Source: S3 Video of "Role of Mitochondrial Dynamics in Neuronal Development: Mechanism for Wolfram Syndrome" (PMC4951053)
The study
WFS1 is a protein of the endoplasmic reticulum membrane; mutations in its gene cause most cases of Wolfram syndrome. The authors lower WFS1 in cultured primary neurons, mainly rat cortical neurons, and examine calcium handling, mitochondria and neuronal growth.

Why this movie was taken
It is the WFS1-deficient example in the mitochondrial trafficking analysis; a separate movie (S2 Video) shows a neuron with control scrambled shRNA. This neuron was transfected with Wfs1 shRNA. Green marks mitochondria; the marker is probably mitochondrially targeted Kikume Green-Red, a photoconvertible protein that is green until converted to red by 405-nm light, but the caption does not name it. Single panel, live confocal imaging at about 37°C is likely. No clock or scale bar is seen in the supplied frames. Related recordings were taken every 10 s for 10 min, but timing for this file is not stated. The caption does not say which type of neuronal process is shown.

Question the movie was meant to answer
How do mitochondria move, if at all, in a neuron with reduced WFS1: how far, how fast and in which directions?

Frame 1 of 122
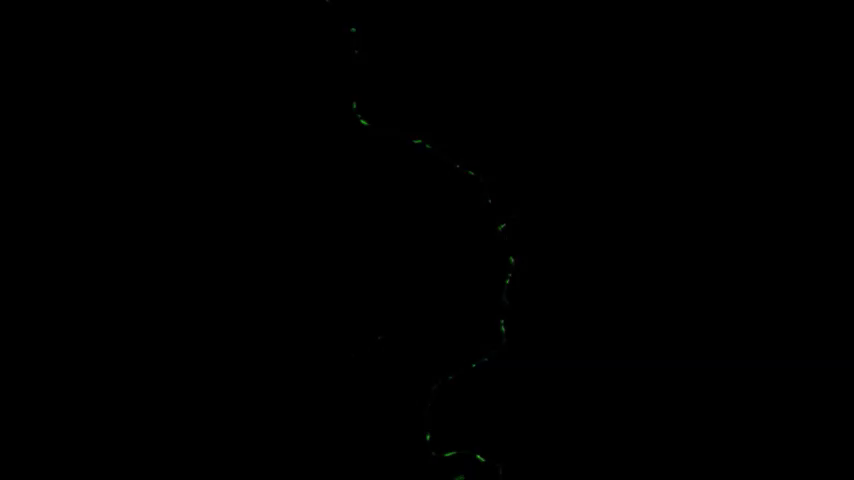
A single long process of a Wfs1-shRNA neuron carries its mitochondria as a sparse single file of separate organelles, and their line traces the winding path of the otherwise dark neurite. The thin shape and wide spacing suggest an axon, with no branch obvious in this frame, but neither the soma nor the tip is identifiable, so outward and homeward directions remain unknown. A faint mitochondrion lying well off the line probably belongs to another process.

Neurons need mitochondria far from the soma to supply ATP and buffer calcium. In other work, kinesin-1 carries them toward microtubule plus ends and dynein toward minus ends, both linked through Miro and TRAK adaptors, while anchors such as syntaphilin hold many axonal mitochondria still. Raised cytosolic calcium acts on Miro to halt transport. Axons of WFS1-deficient cortical neurons have depleted ER calcium and raised cytosolic calcium in later work [PMC11271478], so WFS1 loss could slow mitochondria this way, or indirectly through ER stress or energy shortage. The movie tests whether, how far and which way they travel.

At the start, the mitochondrial marker labels roughly twenty short rods and small dots, some clustered in twos or threes with long empty stretches between. The dimmest dots may be small mitochondria or ones out of focus. Fragmentation by fission is possible, but short mitochondria are also normal in cortical axons, and one frame cannot separate moving from docked organelles.

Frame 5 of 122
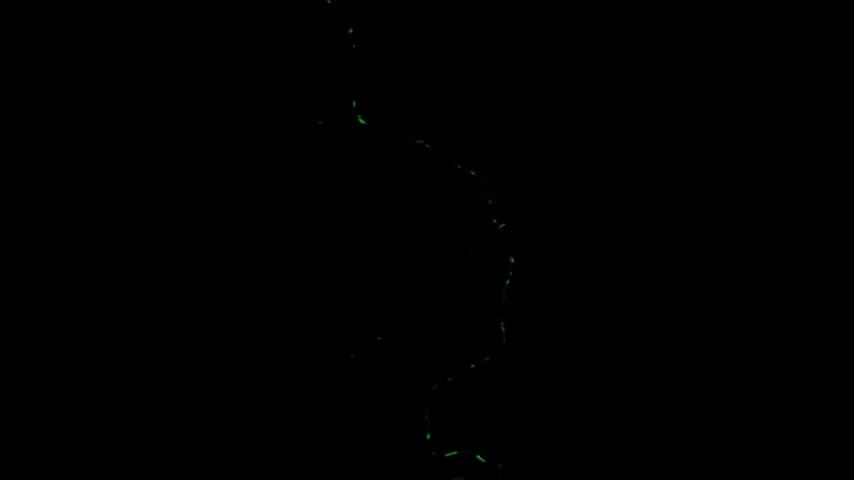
The Wfs1-shRNA neuron keeps nearly all its mitochondria in place: the larger rods along the bends hold their order and spacing, with only slight shifts consistent with the neurite flexing. This fits docking or stalled motors, but these few frames are too short to call them permanently stationary, and many axonal mitochondria also rest in healthy neurons.

Two groups, one beyond the first bend and one farther along the process, abruptly lose about half or more of their marker signal by frame 3, yet stay where they were. In the control movie two patches of mitochondria lose the same signal at the same moment and gain the converted form of a photoconvertible marker, so deliberate local photoconversion is the likely cause here too, although the converted form does not rise clearly. This is not departure or loss of mitochondria.

Only small organelles hint at motion. A faint dot near one end of the visible process steps toward its neighbouring rod, and another dot becomes distinct beside a mid-process mitochondrion, then stays nearly still. By frame 5 a small dim mitochondrion also appears off the line, to the side of the first bend, the first hint that another neurite joins or crosses there.

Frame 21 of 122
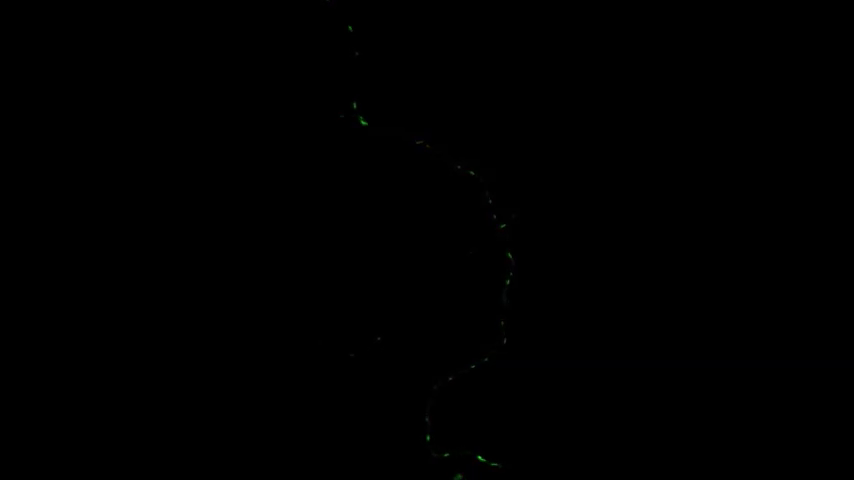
The Wfs1-shRNA neuron still transports some mitochondria, although most of the file stays put. Past the last bend, a long rod resolves into two pieces by frame 10: a short one remains while the other travels toward the neighbouring rod, meets or overlaps it by frame 13, and a mitochondrion then emerges on its far side. Motors could have pulled a rod apart after fission, or two overlapping organelles could have separated. Likewise, the traveller may have passed its neighbour, fused briefly or displaced it; the frames cannot say which.

The dim mitochondrion to the side of the first bend waits until frame 9, then jumps toward the bend by frame 13, about two rod lengths, and backs off slightly by frame 21. Its path shows a second neurite, a branch or a crossing one, meeting the main process at that bend.

Midway along the process, one member of a close pair slides gradually away from the first bend, then separates clearly by frame 21. A mitochondrion nearer the first bend creeps slightly the opposite way, perhaps a short tug or neurite flexing. The faint dot near the first-bend end steps once toward that bend, then stops. Such short, intermittent runs suggest motors competing with anchors, but also occur in healthy neurons, so WFS1 loss cannot be blamed from this alone.

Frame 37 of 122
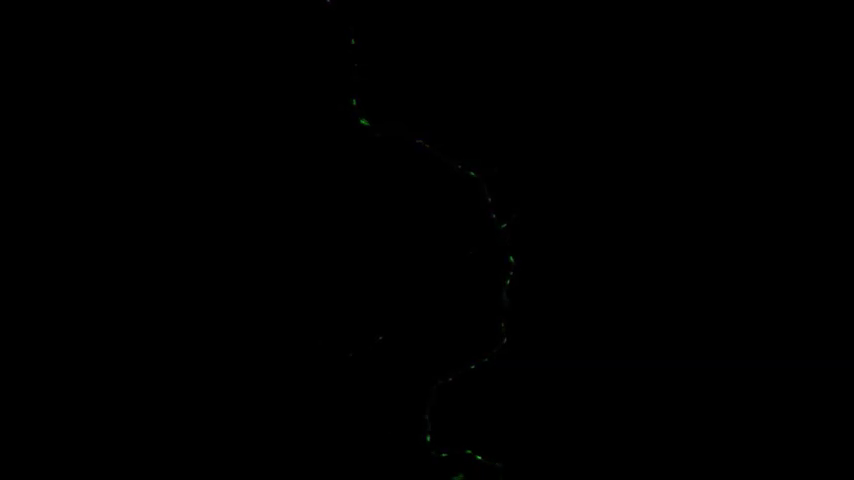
The Wfs1-shRNA neuron still drives mitochondria both ways, mainly near the two visible ends of the process. Past the last bend, an organelle separates from or beside the bright rod and reaches its neighbour nearer that bend by frame 24, then backs up by frame 29 and stays parked between the two. This reversal suggests opposing kinesin and dynein activity on one cargo, although the separation could be either fission or the parting of overlapping organelles. Meanwhile, the outermost rod leaves its place and is probably the mitochondrion caught at the field's edge in frame 26; its absence afterwards fits transport out of view.

At the first bend, the dim mitochondrion on the side neurite advances again by frame 23, and by frame 25 it is gone as a separate spot, while a faint tail lies against the docked rod. It probably reached the main process and overlapped the organelles there; fusion is unproven.

At the opposite end from the last bend, a mitochondrion rests until frame 29, steps toward the first bend by frame 32 and slows; the dim dot ahead makes a similar step by frame 37.

The middle file remains in place. Two neighbouring mitochondria there drift and return together, more like neurite flexing than independent transport. WFS1 depletion has therefore not abolished transport, but one neuron cannot show any effect on speed or frequency.

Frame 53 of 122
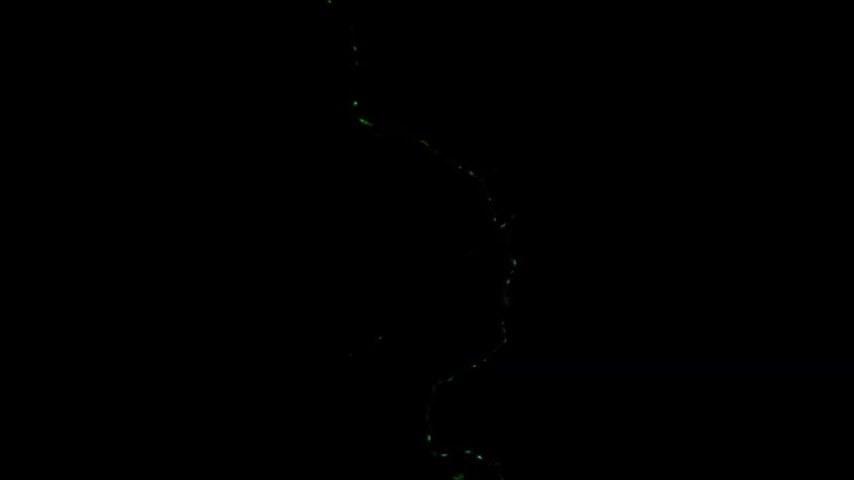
The Wfs1-shRNA neuron moves mitochondria mostly in short, reversible runs with little net gain. Before the first bend, the dim dot stays put until frame 42, jumps toward the bend by frame 45, then backs up to its start by frame 53, while the mitochondrion behind it steps toward the bend. The rod nearest that bend makes a similar small advance by frame 42, then slips partly back, looking rounder. Opposing motors, or a run ended by an anchor, could explain these reversals.

In the dim pair beyond the bend, probably photoconverted earlier, the longer mitochondrion closes the gap by frame 48, and by frame 50 a faint dot lies farther along. This could be contact followed by departure of the shorter one, or fusion then fission; exchange of contents is not resolved.

Past the last bend, the organelle that had reversed stays parked among its neighbours. Another mitochondrion shows at the field's edge around frames 40–42, then fades, so some traffic probably continues there.

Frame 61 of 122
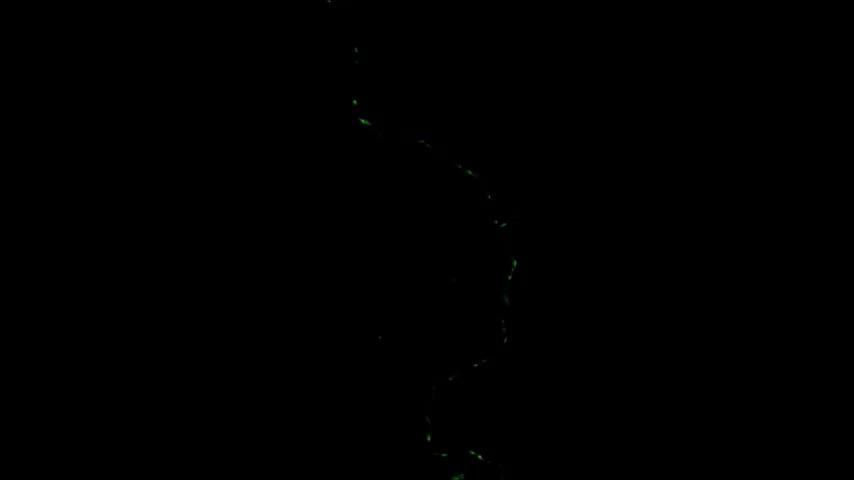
The Wfs1-shRNA neuron still holds most of its mitochondria in place, and what moves does so only over short distances. Beyond the first bend, the dim elongated mitochondrion looks narrower along its length by frame 57, then resolves into two pieces at frame 61. Fission, in which Drp1 constricts mitochondria at ER contact sites in other work, is plausible, but so is the parting of two touching organelles. This weakly favours a temporary association of the pair seen earlier, not lasting fusion. The faint dot farther along is no longer distinct, but compression refreshes much of the image at frame 61, so neither its loss nor the timing of the split is secure.

The small mitochondrion next along the neurite shifts slightly toward the first bend by frame 57, then mostly returns. Past the last bend, one rod closes part of the gap to its outer neighbour. Small motor-driven tugs on tethered organelles, or neurite flexing, could explain both; no long-range run is seen.

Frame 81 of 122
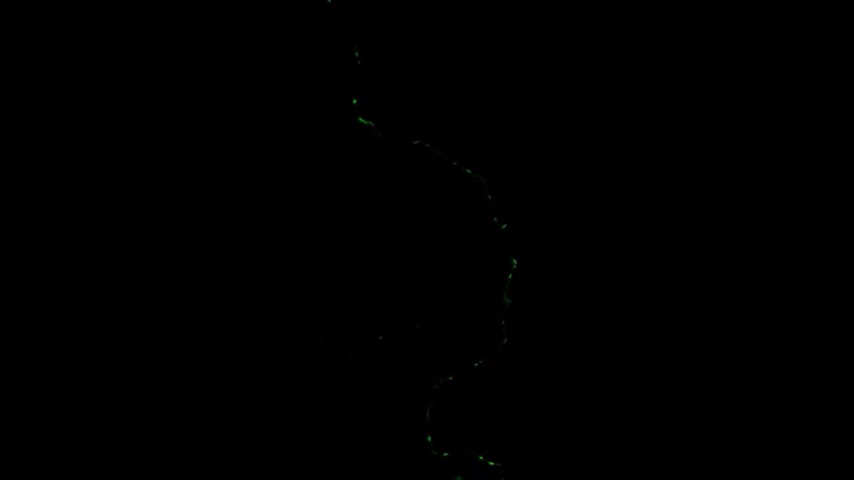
The Wfs1-shRNA neuron can still carry a mitochondrion past a resting neighbour, or at least exchange places with it. Past the last bend, the inner of two close rods reaches the outer one by frame 71. They appear as one bright body through frame 74, as expected if their marker signals add, and by frame 78 a mitochondrion emerges on the outer side and moves farther out by frame 81. This repeats the hand-off near frames 10–13; passing, brief fusion followed by fission, or displacement of the neighbour all remain possible.

Beyond the first bend, the split seen at frame 61 persists, so it was real: by frames 78–81 the longer piece has drawn back toward the bend. The small mitochondrion farther along also steps that way. The large rod at the bend, which began to lengthen around frame 51, is about half again its earlier length by frame 71 and keeps a thin, dim extension, probably a motor-pulled end or a second organelle sliding out from overlap.

The middle file is not frozen. In two places neighbouring mitochondria have crept together by close to a rod length since the start, one set now touching, far slower than any run. Slow drag on tethered organelles or a sliding cytoskeleton could do this.

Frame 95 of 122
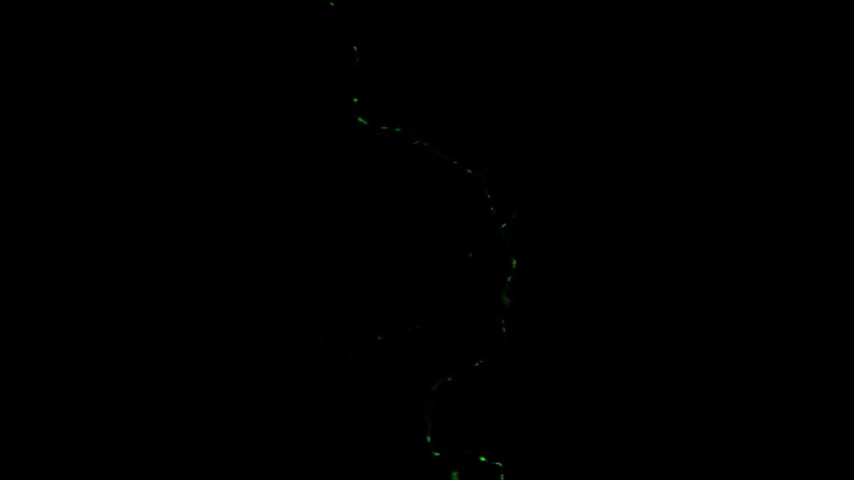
The Wfs1-shRNA culture now sends mitochondria through a site that had held its own for most of the movie. A mitochondrion appears on the side neurite near the first bend only in frame 89 and is gone by frame 91, when the bend rod's extension is longest. By frame 93 the extension is gone and a bright body lies just beyond, and by frame 95 two mitochondria travel in line toward the dim pair while the shorter rod stays docked. One rod with an extension plus one arrival would account for all three bodies, so one of the pair was probably the arrival that rounded the bend, and the other the freed extension. Which is which, and whether fission was involved, cannot be seen.

A second newcomer uses another path. A dim mitochondrion enters at the field's edge in frame 91, lies across the main process beside the oblique mid-process mitochondrion in frame 93, and is far into the dark space beyond by frame 95. It moves about five rod lengths per new image, by far the fastest run so far, while the oblique one stays docked; a crossing neurite is likely.

Elsewhere, two small mid-process mitochondria step toward the first bend, mostly after frame 93. Just past the last bend, a mitochondrion slips back toward that bend, while the outermost one advances and another shows at the field's edge. Traffic runs both ways and has increased in several places at once, which could reflect a shared calcium or energy change or chance.

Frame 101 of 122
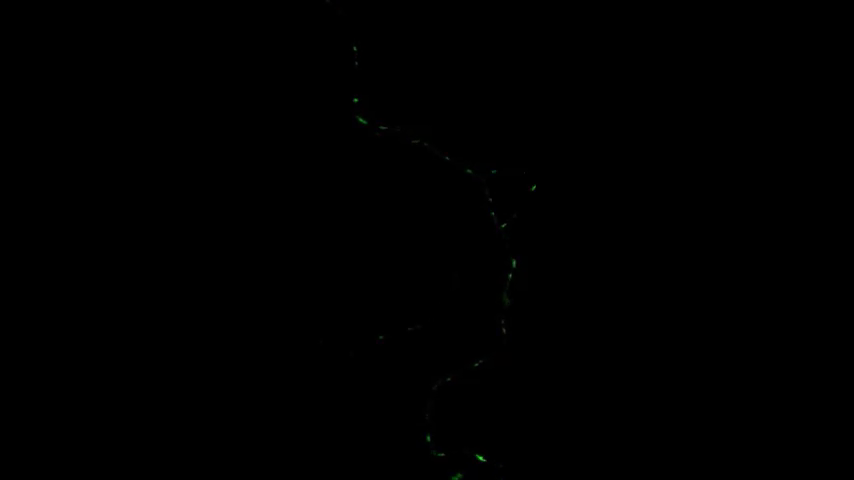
The Wfs1-shRNA neuron now sustains a long run, so its motors can still carry cargo persistently. The leading mitochondrion that set out from beside the bend rod meets the dim pair by frame 97, most likely passes it and a small mid-process mitochondrion by frame 99, and lies beyond the next docked rod at frame 101, moving two to four rod lengths per new image. Steady progress supports one traveller, and its follower has stayed put. Meanwhile the small mid-process mitochondrion has stepped toward the first bend, so opposite traffic shares the track.

The traveller ends just off the main line, where a side branch or crossing neurite probably leaves it. Separately, the dim runner that crossed the main process covers another five rod lengths by frame 97, takes a much shorter step by frame 99, then speeds up again toward a faint mitochondrion that has rested there since the start. A bright newcomer at the field's edge in frame 101 enters where the dim runner did, as expected if both use the same crossing neurite.

Past the last bend, two rods overlap or fuse by frame 97, while mitochondria near both ends leave view.

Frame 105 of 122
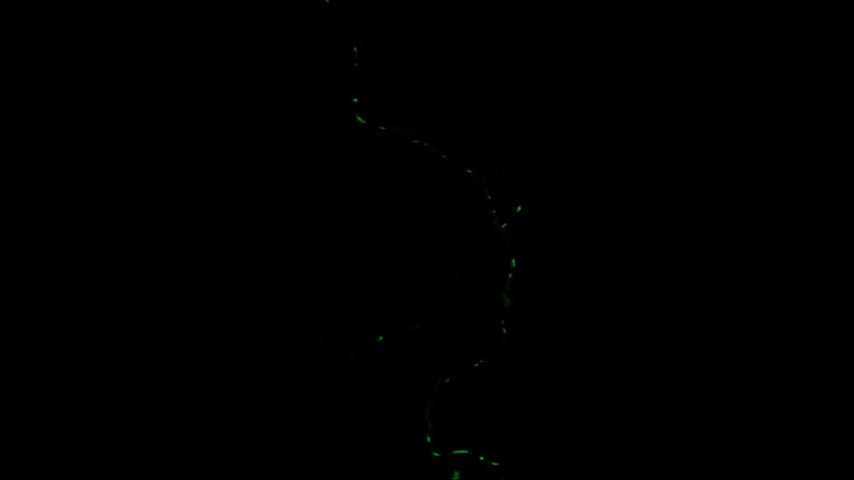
The Wfs1-shRNA culture now shows motor-driven traffic along side processes while the main file stays mostly docked. The dim runner disappears from its track by frame 103, and the resting mitochondrion in its path nearly doubles in signal, then brightens further by frame 105. The runner most likely reached it and lies on or beside it, so the two look like one. Overlap, docking at a shared site and fusion cannot be told apart, and a focus change could add to the brightening.

The bright newcomer follows the same route, advancing in near-equal steps toward the oblique mid-process mitochondrion, at first much more slowly than the earlier runner. The long-run traveller is gone by frame 103, with no clear new arrival on the main line, so it probably left the field or focus along the other side process.

Past the last bend, the overlapped pair resolves into two rods by frame 103, which weakens lasting fusion. By frame 105 a long, thin mitochondrion reaches toward the bend, a small one stays behind and a rod lies farther out. Motors pulling one end could have stretched it, but end-to-end organelles or motion blur are possible. Another mitochondrion appears at the field's edge in frame 103, and the farther rod could be that newcomer moving inward.

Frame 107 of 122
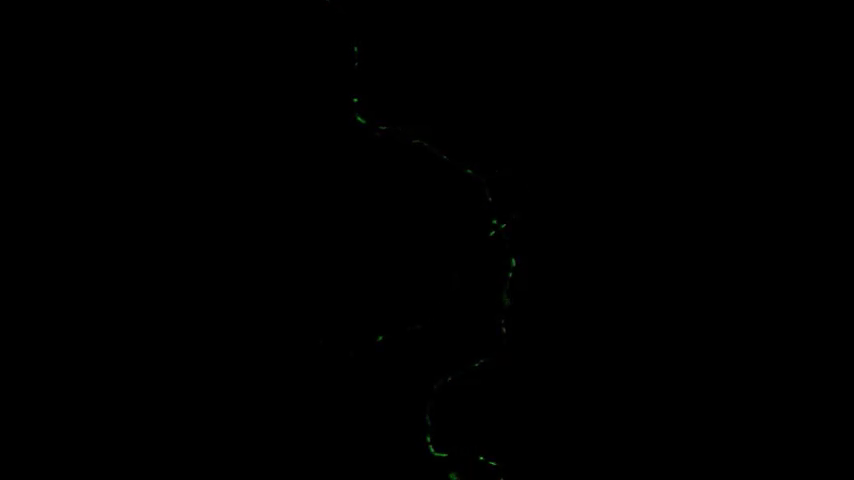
The Wfs1-shRNA culture moves one mitochondrion straight across the main process. The newcomer is gone from its side of the line, the oblique mid-process mitochondrion still lies in place, and a similar rod now sits on the far side, along nearly the same path. Passing is the simplest reading, though the newcomer could have stopped and displaced the oblique one. Continuation across the line favours a separate crossing neurite over a branch.

Close by, a small mitochondrion on the main process probably steps away from the first bend, against its earlier direction, so opposing motors may still be competing on it.

Past the last bend, the long mitochondrion advances as a unit and leaves its former stretch empty, so it was in transit rather than stretched from a fixed anchor. It reaches the docked rod at the bend, where the two form one continuous bent body; overlap or fusion cannot be told apart. The two organelles farther out hardly move.

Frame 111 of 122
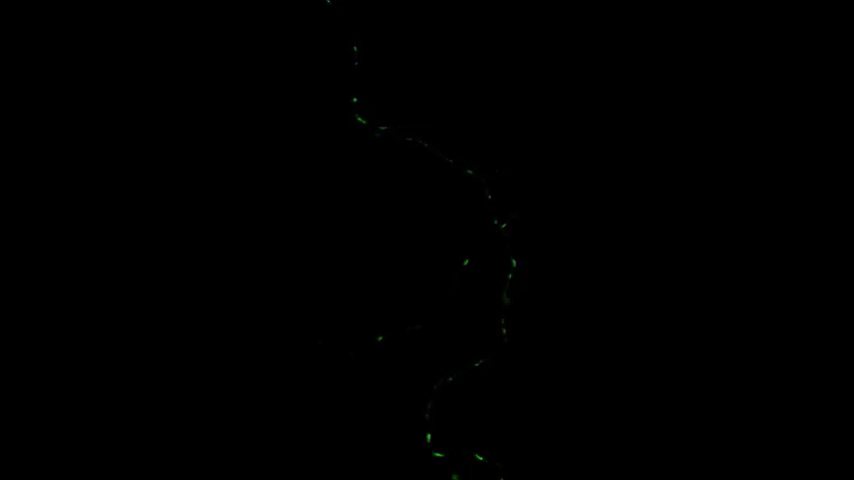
The Wfs1-shRNA culture still moves mitochondria over long distances between pauses. The one that crossed the main process waits beside it through frame 109, then by frame 111 has made a long step into dark space, toward where the earlier fast runner stopped. The oblique docked mitochondrion stays, so this further supports a separate crossing neurite.

At the last bend, the continuous body separates, which weakens lasting fusion. One rod stays docked while the other part probably rounds the bend and passes a short docked mitochondrion by frame 109. By frame 111 it has left that stretch and the short mitochondrion looks longer and brighter, so the traveller most likely backed up into overlap, as if opposing motors took over. Farther out, the rod closes on its small neighbour and they become indistinguishable.

Beyond the first bend, the longer mitochondrion of the dim pair steps toward that bend while a small one farther along advances steadily away. Most others stay docked.

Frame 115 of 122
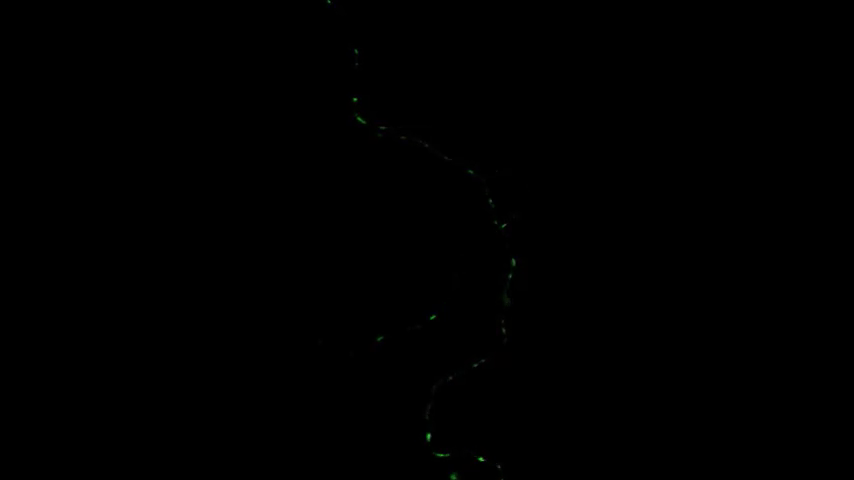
The Wfs1-shRNA culture sustains one fast run, then slows it. The mitochondrion on the probable crossing neurite covers four to five rod lengths by frame 113, then makes a step less than half as long by frame 115. The earlier runner took its own short step, between frames 97 and 99, over exactly this stretch before speeding up again. Two cargoes slowing in one place suggest a local feature, such as a bend, a microtubule gap or switch, a docking site or a calcium signal, although a path curving out of the focal plane would look the same.

On the main process, small mitochondria still move both ways. The longer one of the dim pair keeps creeping toward the first bend, while the small one farther along advances away, then appears as two spots; fission or separation of overlapping organelles could explain this.

Past the last bend, the docked rod lengthens outward, perhaps pulled by motors or by an overlapped organelle sliding out. Farther out, the merged pair briefly resolves in frame 113, arguing against stable fusion, and a small mitochondrion enters from the field's edge.

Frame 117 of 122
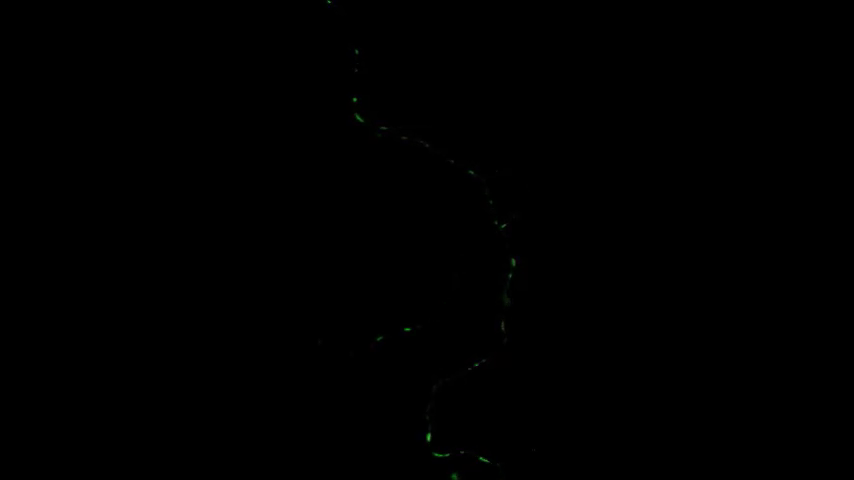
The Wfs1-shRNA culture shows that the slowing on the crossing neurite was brief: the runner resumes by frame 117 with a step of nearly three rod lengths. The earlier runner also sped up again just here, reaching almost the same point one image after its short step. A repeatable slow stretch that cargoes can get through fits better than a lasting stop signal, and better than chance stalls of the motors. The mitochondrion that rests ahead, probably with the earlier runner upon it, has not moved.

On the main process, a small dim mitochondrion between the last bend and the next docked pair probably makes a long step away from that bend, leaving its old place empty and stopping beside the pair. Near the first bend, the dim dot steps toward the bend, while the small mitochondrion farther beyond it continues away, so traffic still runs both ways.

Past the last bend, a small mitochondrion now lies inward of the former merged pair, the pair's rod looks longer outward, and the newcomer's spot has faded. The newcomer may have joined or overlapped the rod as its small neighbour left; fusion is unproven.

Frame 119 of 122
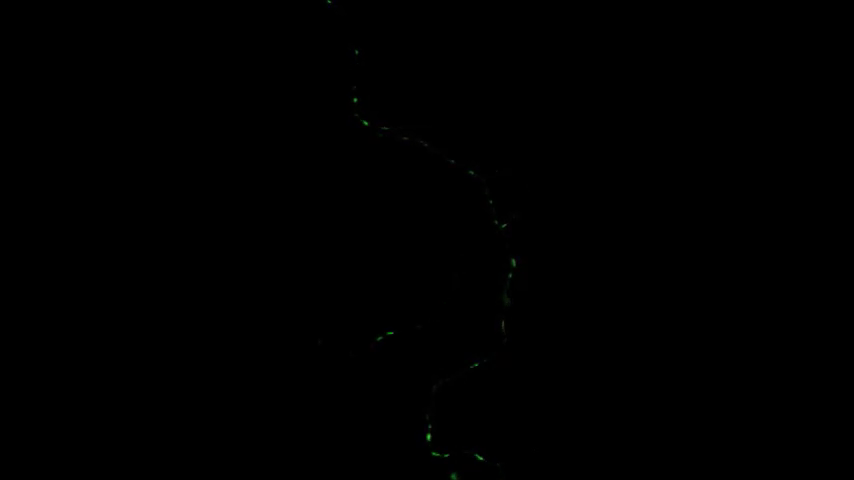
The Wfs1-shRNA neuron shifts the mitochondrion at the first bend by less than its own length. Most of the rod slides around the bend, away from the visible end, while a small, dim body remains near its old place. This restores much the arrangement of frame 1, a small body beside a rod, so the slide more likely uncovers a neighbour hidden beneath it than tears a piece off, and it falls short of release from an anchor. On the side before the bend, the dim dot probably steps toward the bend, about as far as its earlier jump near frame 43, so even long-parked organelles remain movable.

On the crossing neurite, the runner takes a shorter step and comes to lie next to the resting mitochondrion that the earlier runner reached. Two cargoes have thus been carried to the same spot, which fits a shared destination or docking site.

Beyond the last bend, the elongated body separates into two pieces, while the rod farther out moves toward that bend. A small mitochondrion also becomes distinct beside the docked rod at the bend, which looks shorter. These partings could be fission or separation of overlapping organelles. Most of the middle file barely moves.

